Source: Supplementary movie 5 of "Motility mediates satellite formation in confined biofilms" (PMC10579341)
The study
The authors embed single Escherichia coli cells in a soft, semi-dense hydrogel, let each grow into a three-dimensional colony, and ask how cell-surface structures and gel density affect colony shape and expansion. They combine imaging, knock-out mutants and a lattice growth model.

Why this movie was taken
It is one of five time-lapse movies following growing colonies over time, complementing confocal snapshots of mature colonies. The bacteria carry a plasmid giving IPTG-induced yellow fluorescent protein, so yellow shows the bacteria. Imaging was wide-field fluorescence on an inverted microscope with a 20x air objective, chosen over confocal to reduce bleaching and photo-toxicity; out-of-focus light is therefore included. Single panel, 14 frames, one every 50 min according to the methods (about 11 h in total if every frame was kept). No clock or scale bar is visible in the frames seen. The strain, medium and gel concentration are not stated for this file; it is probably the wild-type parental strain in about 0.3% agarose.

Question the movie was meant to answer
How do the size, outline and immediate surroundings of a gel-embedded colony change over time?

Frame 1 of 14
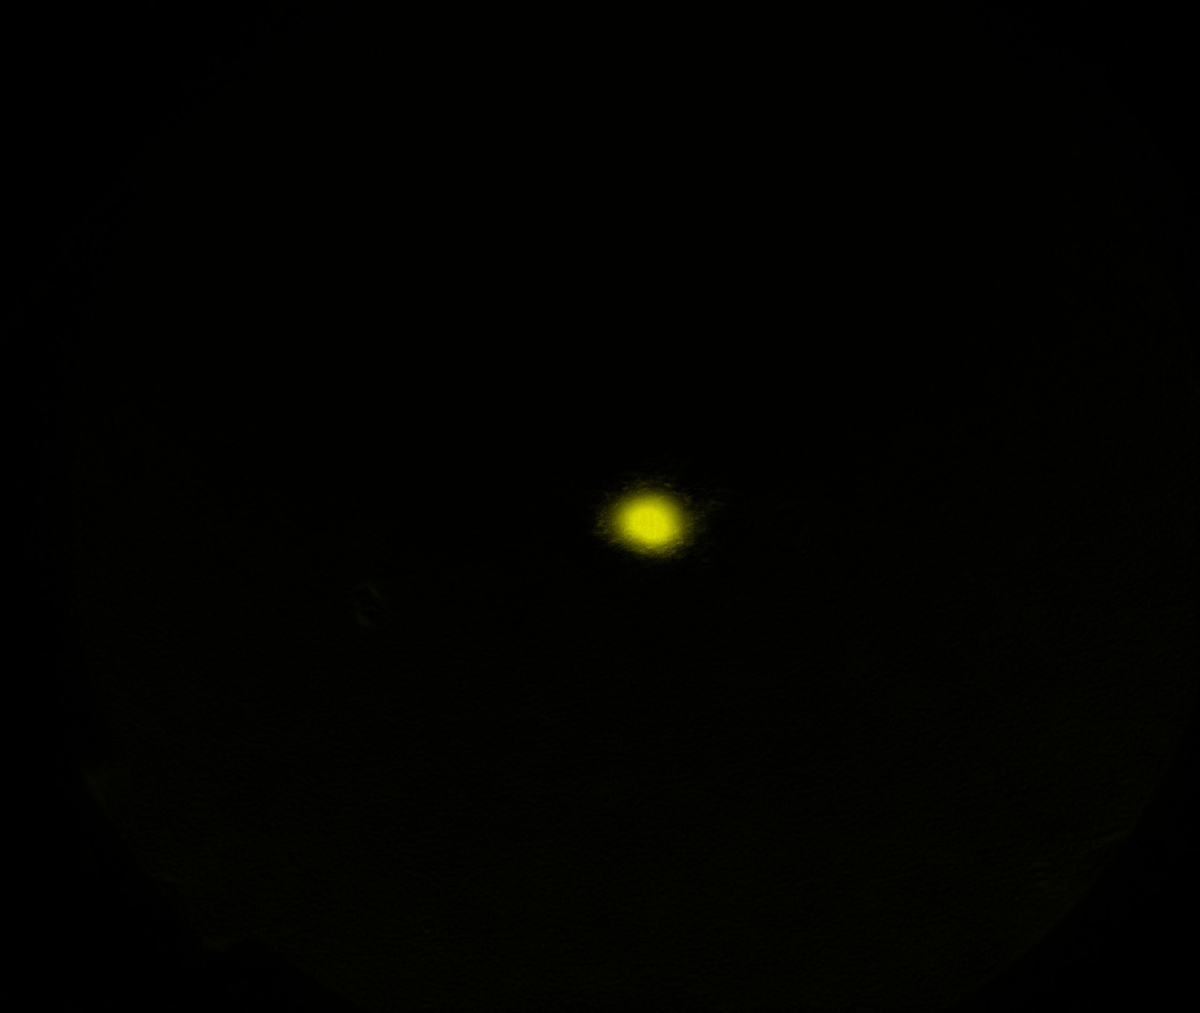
Escherichia coli trapped as a single cell in a soft agarose mesh divides where it sits, and its descendants accumulate as a three-dimensional clone. Each division adds volume, so the colony must deform or crack the gel, or send cells through its pores. From other work, surface structures bear on that balance: adhesins such as antigen 43, fimbriae and curli can hold neighbours together, whereas flagella let cells swim through water-filled pores at about 0.3% agarose. Nutrients and oxygen arrive by diffusion, so rim cells should come to outgrow those in the core as the colony enlarges. The movie tests how these processes shape the colony's size, edge and surroundings.

Filming begins well after founding: the clone is already a compact, slightly oval mass, and its YFP shows that the cells have induced the reporter. The core is brightest because many cells are stacked along the light path, though its near-uniform signal may hide internal structure. Around it lies a faint, grainy, uneven fringe, reaching farther on some sides. Its graininess suggests sparse cells or small clusters outside the main mass, probably pushed or swum into the gel, but wide-field blur contributes and one frame cannot show movement. The gel beyond is almost free of signal, so any dispersal is still local.

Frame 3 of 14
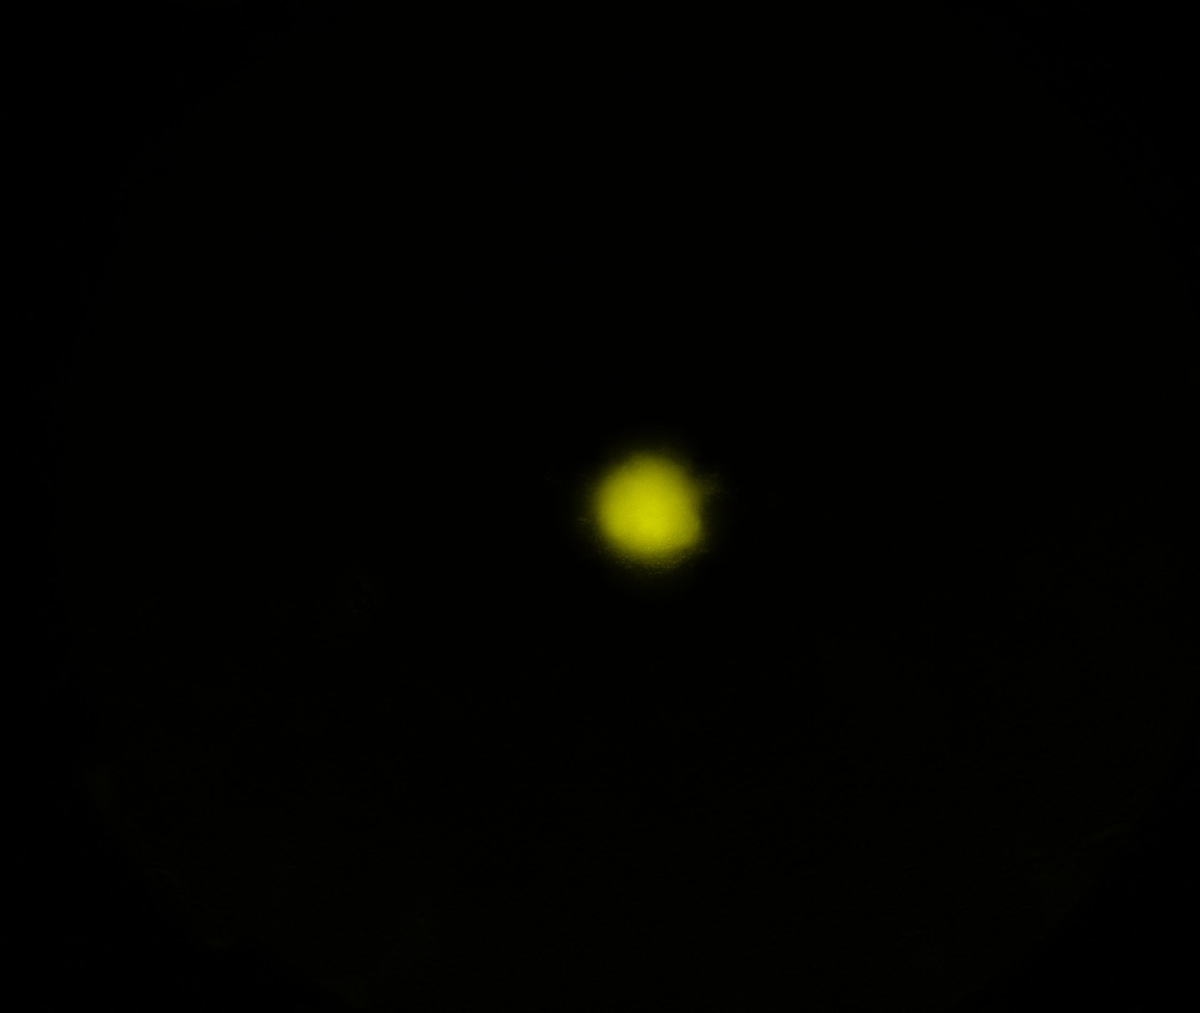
The clone is in rapid growth, and the dense mass is expanding faster than its outlying cells spread. Its diameter grows about 1.5-fold over two intervals (about 100 min by the methods). If it expands equally in depth, that is three- to fourfold in volume, or nearly two doublings, so most cells are probably still well fed and dividing.

The main body has advanced into the grainy fringe, whose outer limit moves only about half as far and scarcely at all on the flank where it already reached farthest. Specks remain mainly along one margin, where they advance with the front, and on the flanks. The fringe cells are probably being overtaken or merging with the mass as they divide, while some on that margin may be surface cells carried outward; neither pattern needs sustained swimming away. Colony and field share a common shift, so that displacement is probably gel or stage drift. The outline is rounder, as expected if division pushes outward fairly evenly, though a small shoulder on one flank hints that the gel yields unevenly. The slightly dimmer core may reflect display scaling or bleaching, so it does not show YFP loss.

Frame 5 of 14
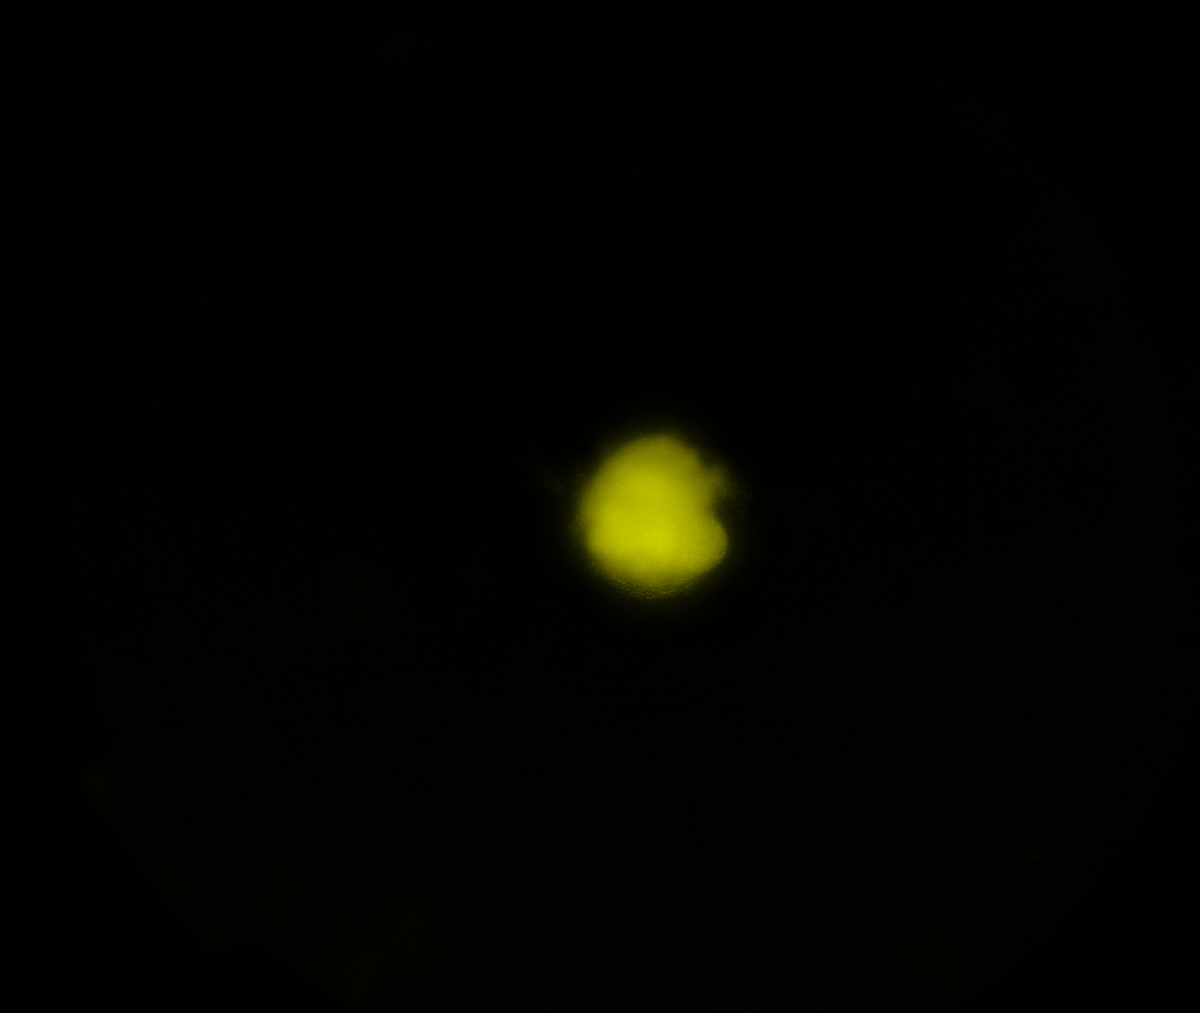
The clone is still growing fast but no longer expands evenly: the shoulder has become a broad, smooth-edged lobe, and a notch separates it from a fuzzier outgrowth on the same flank. The lobe stays continuous with the main mass throughout, which favours budding of the clone over fusion with a second colony. Dividing cells probably press into a weaker or cracked part of the agarose, where less resistance lets the bulge enlarge; locally faster growth or unseen structure in depth could also contribute.

The fuzzy outgrowth arises where sparse specks lay before and has brightened, so those outlying cells probably multiplied, were joined by others from the mass, or both. On the opposite flank faint wisps now fan from the rim into the gel beyond the blurred halo, so sparse cells are probably accumulating there too. Diameter rises about 1.4-fold, or 2.5- to threefold in volume if depth keeps pace. The width added matches that of the first two intervals, so the front is advancing steadily and the apparent volume doubling time lengthens from about 50 to about 70 min. Growth per unit volume is therefore already falling, possibly from early nutrient limitation, gel resistance or both.

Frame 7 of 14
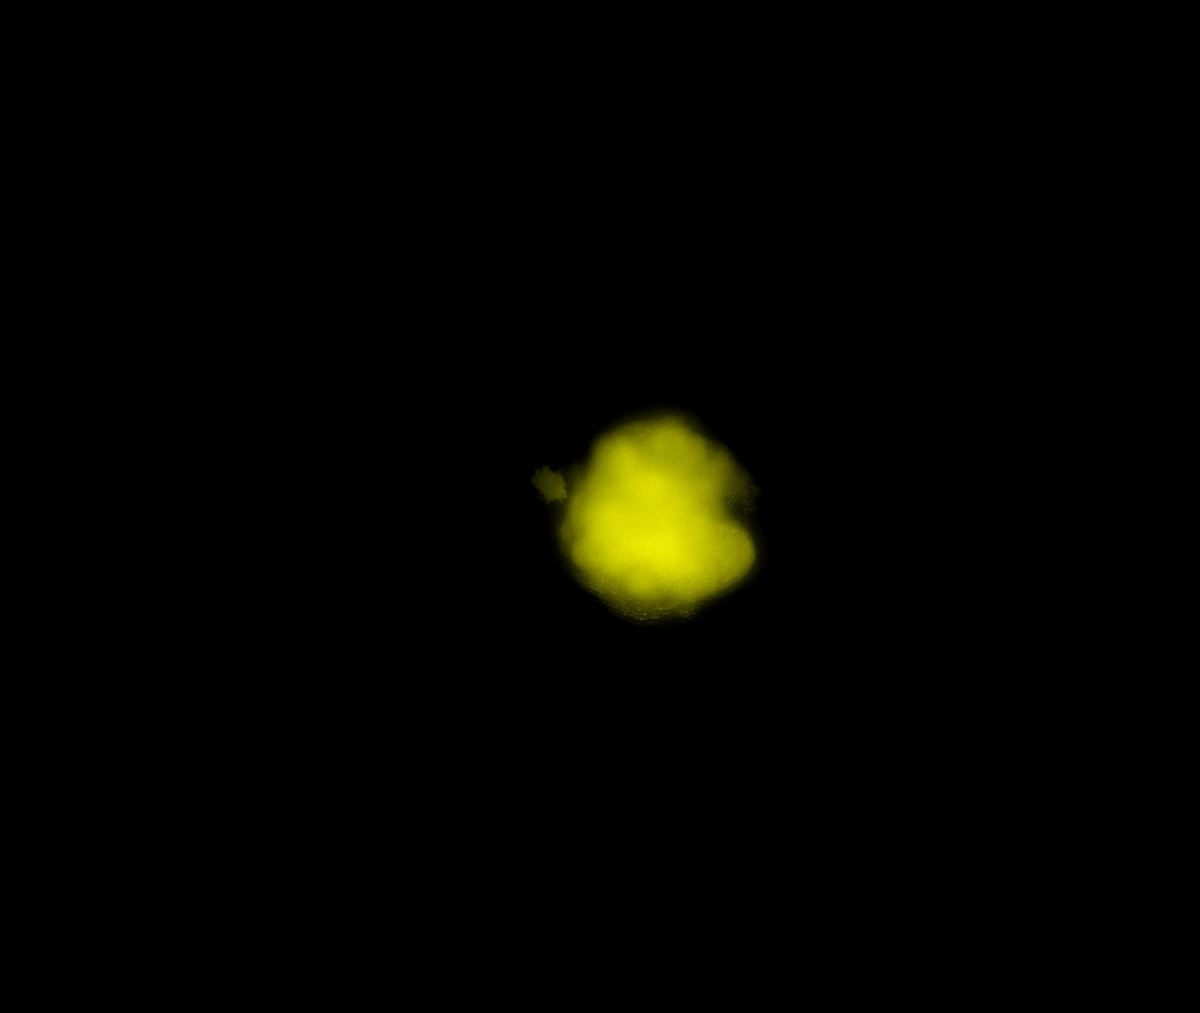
The clone now grows at several fronts, and the wispy outgrowth on the flank opposite the lobe has become a distinct small population. The wisps there graded into the colony rim; now a ragged patch shows strong enough YFP to stand out, and it roughly doubles in area between its first clear appearance and now, so its cells are probably dividing in place or still arriving. They may have swum or been squeezed through a pore or crack next to the clone, though a separate founder remains possible. The apparent gap and jagged edge come with a darker display that clips faint signal, so they do not show a detached satellite.

The main mass has turned from smooth to lumpy, with several rounded bulges, as if division keeps finding different weak spots in the agarose. Sparse cells are filling the notch, and grains along one margin lie in arcs parallel to the edge, perhaps layers pressed against gel. Diameter rises about 1.2-fold, or roughly 1.8-fold in volume if depth keeps pace, which is just under one doubling. Clipping may trim the faint edge and understate this, but growth per unit volume still falls, possibly from nutrient limitation or gel resistance.

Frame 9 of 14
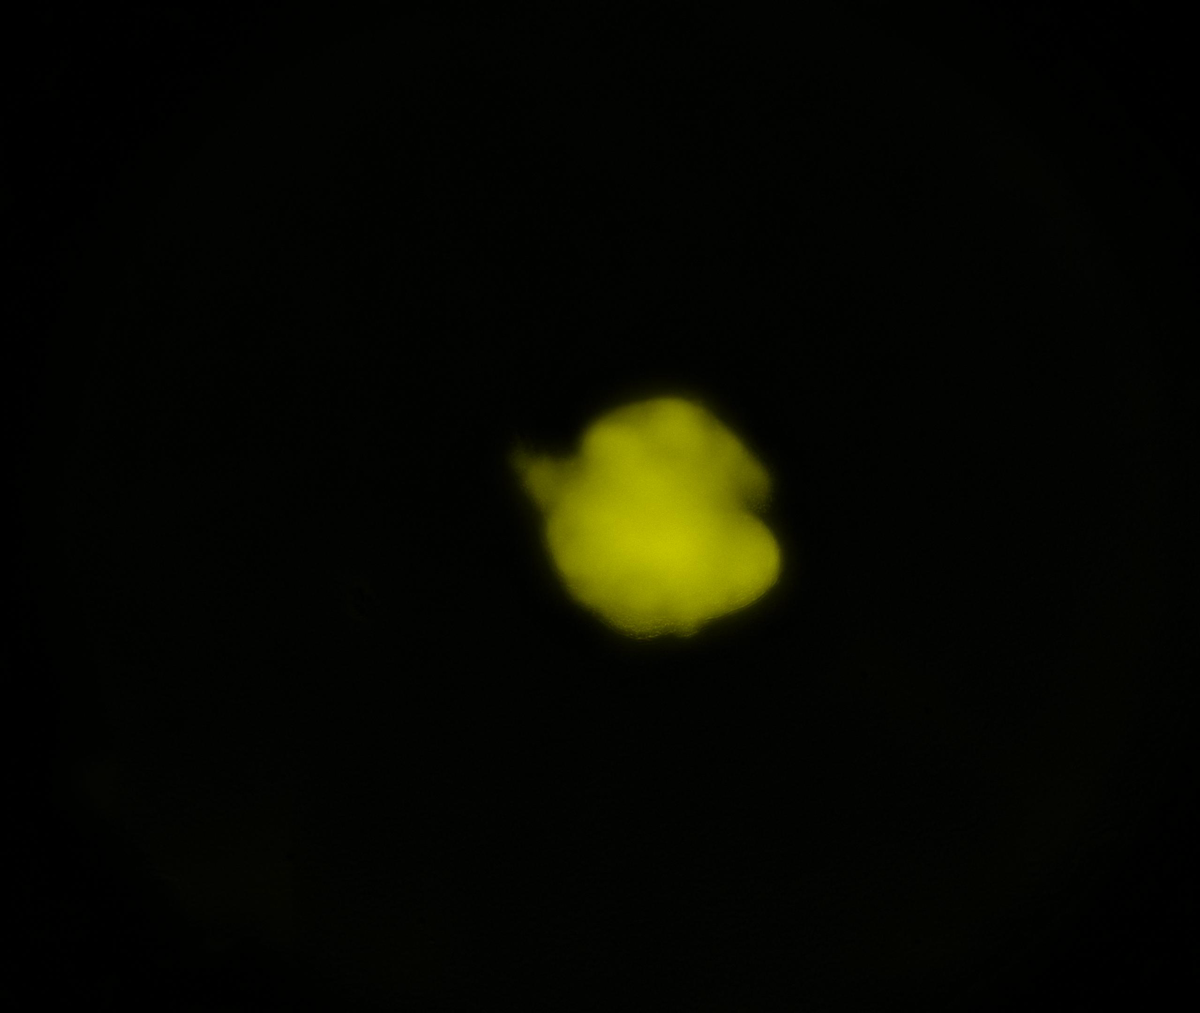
The clone keeps pushing outward on nearly every side, by steady advance of its front rather than exponential growth. Its diameter rises about 1.25-fold, or roughly 1.9-fold in volume if depth keeps pace, which is about one doubling. The width added per interval has stayed roughly constant since filming began, while growth per unit volume falls. That pattern fits cells dividing mainly in a well-fed outer layer while the core slows, as modelled for E. coli colonies in glucose-limited soft agar, where growth becomes diffusion-limited [PMC5549765]. Mechanics is a real alternative, because on solid surfaces linear spreading of E. coli colonies was attributed to mechanical constraints instead [PMC12106844]; YFP cannot show which cells divide here.

The side population now appears as a tapered spur continuous with the main mass, its faint tip reaching farther into the gel. Its cells probably multiplied or spread along a crack as the colony edge closed in. The overall dimming accompanies a change in display scaling and does not show YFP loss.

Across the clone, the fuzzy outgrowth has thickened into a second lobe, leaving few separate grains in the narrowing notch.

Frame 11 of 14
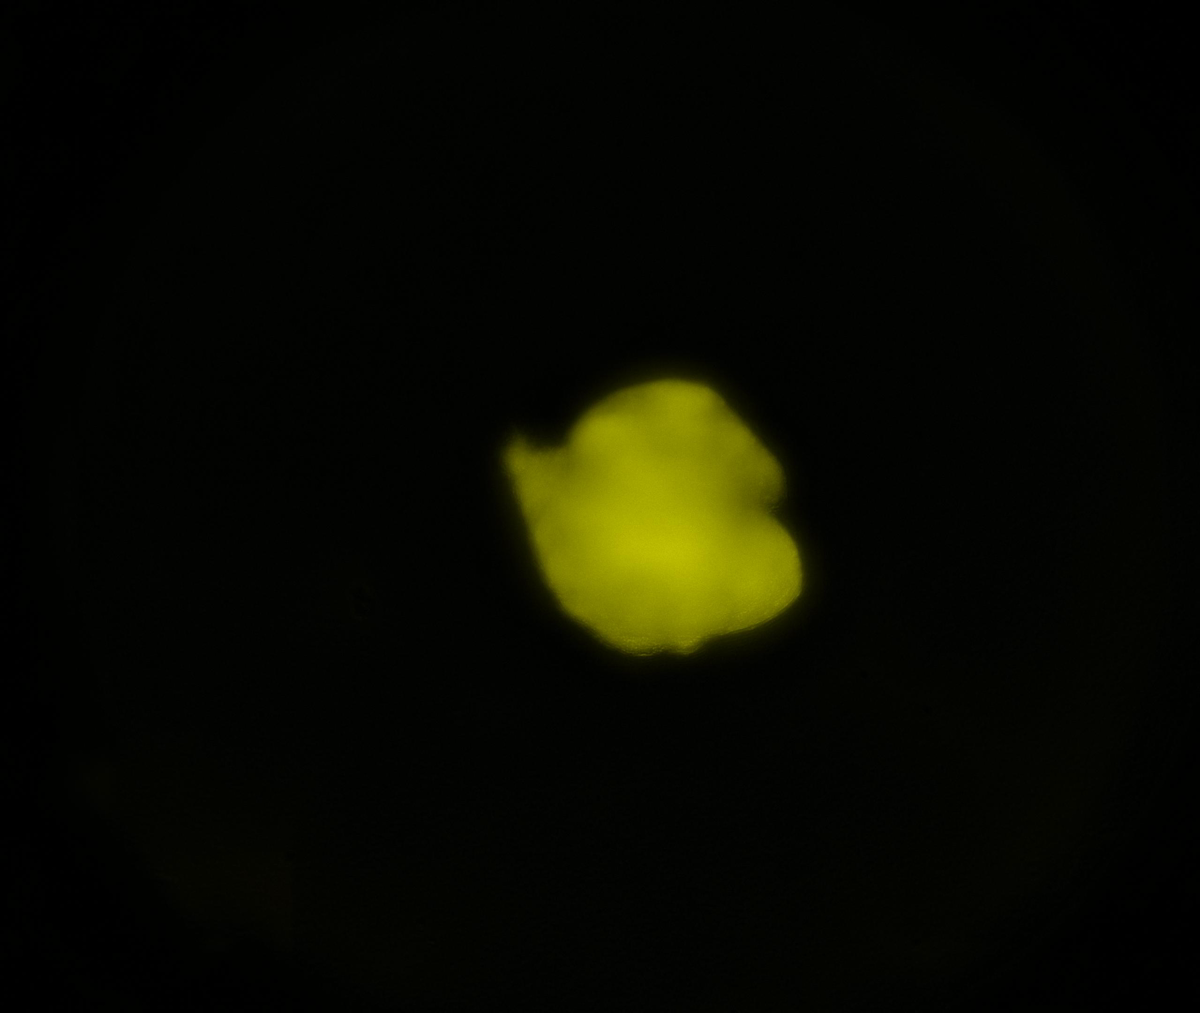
The clone is still expanding by steady advance of its surface, and growth per unit volume keeps falling. Its diameter rises about 1.15-fold, or roughly 1.5-fold in volume if depth keeps pace, with most fronts adding a similar width in each interval. That continues to fit division concentrated in a fed outer layer, with gel resistance as a possible contributor.

The spur is now being absorbed. Its tip brightens but advances less than the main fronts, while cells fill the angle along one side of its base, leaving a nearly straight flank. Its cells probably divide and pack an existing gap rather than stream outward, which weakens the case for sustained swimming.

The notch persists and moves outward because cells fill its floor while both lobes advance. A small knob on the grainy margin is also carried outward, so the clone probably pushes the gel as a cohesive body, keeping its surface irregularities. No YFP-bright cells are resolved in the gel beyond.

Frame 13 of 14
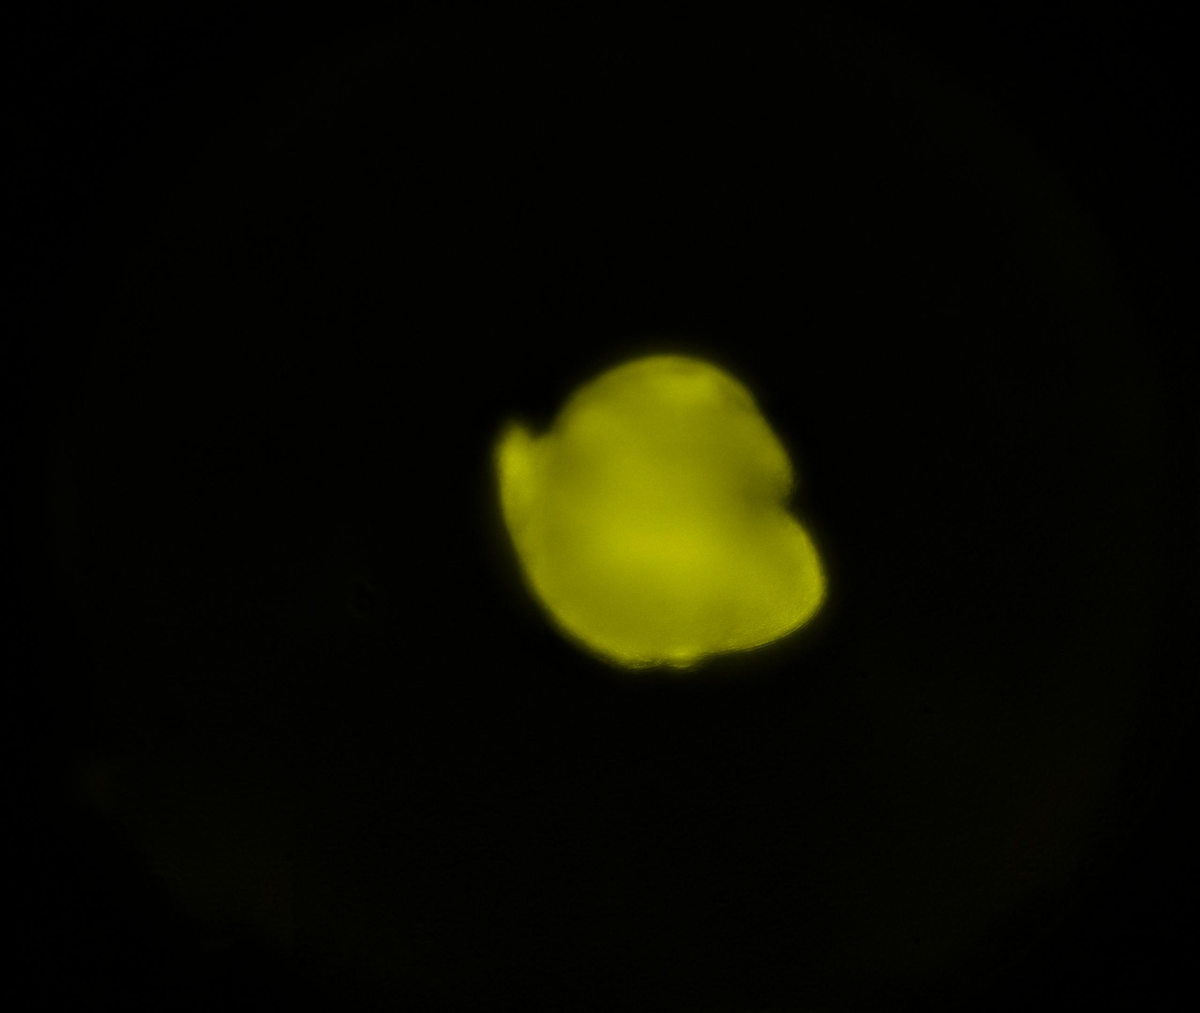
The clone is still advancing as one cohesive front, and its outline is smoothing as its surface recesses fill. Its diameter rises about 1.14-fold, or roughly 1.5-fold in volume if depth keeps pace. The width added stays the same, so growth per unit volume keeps falling, with an apparent doubling time now near three hours.

The spur's straight flank now bulges outward and its tip has become blunter and brighter, from about two-thirds of the colony's peak signal to nearly equal to it, while the angle beside it has narrowed to a cleft. Its cells are probably still dividing and thickening in depth. The notch also becomes shallower as its floor catches up with the smaller lobe, while the larger lobe moves ahead. The small knob on the grainy margin is carried outward again and brightens while keeping its relief, so this irregularity persists as the clone pushes the gel.

YFP now rises toward parts of the rim, including the larger lobe and spur. Better-supplied outer cells could produce this, since fluorescent proteins of this family need oxygen to mature [PMC6037777], but denser packing or edges in sharper focus could too. No escaping cells are resolved.

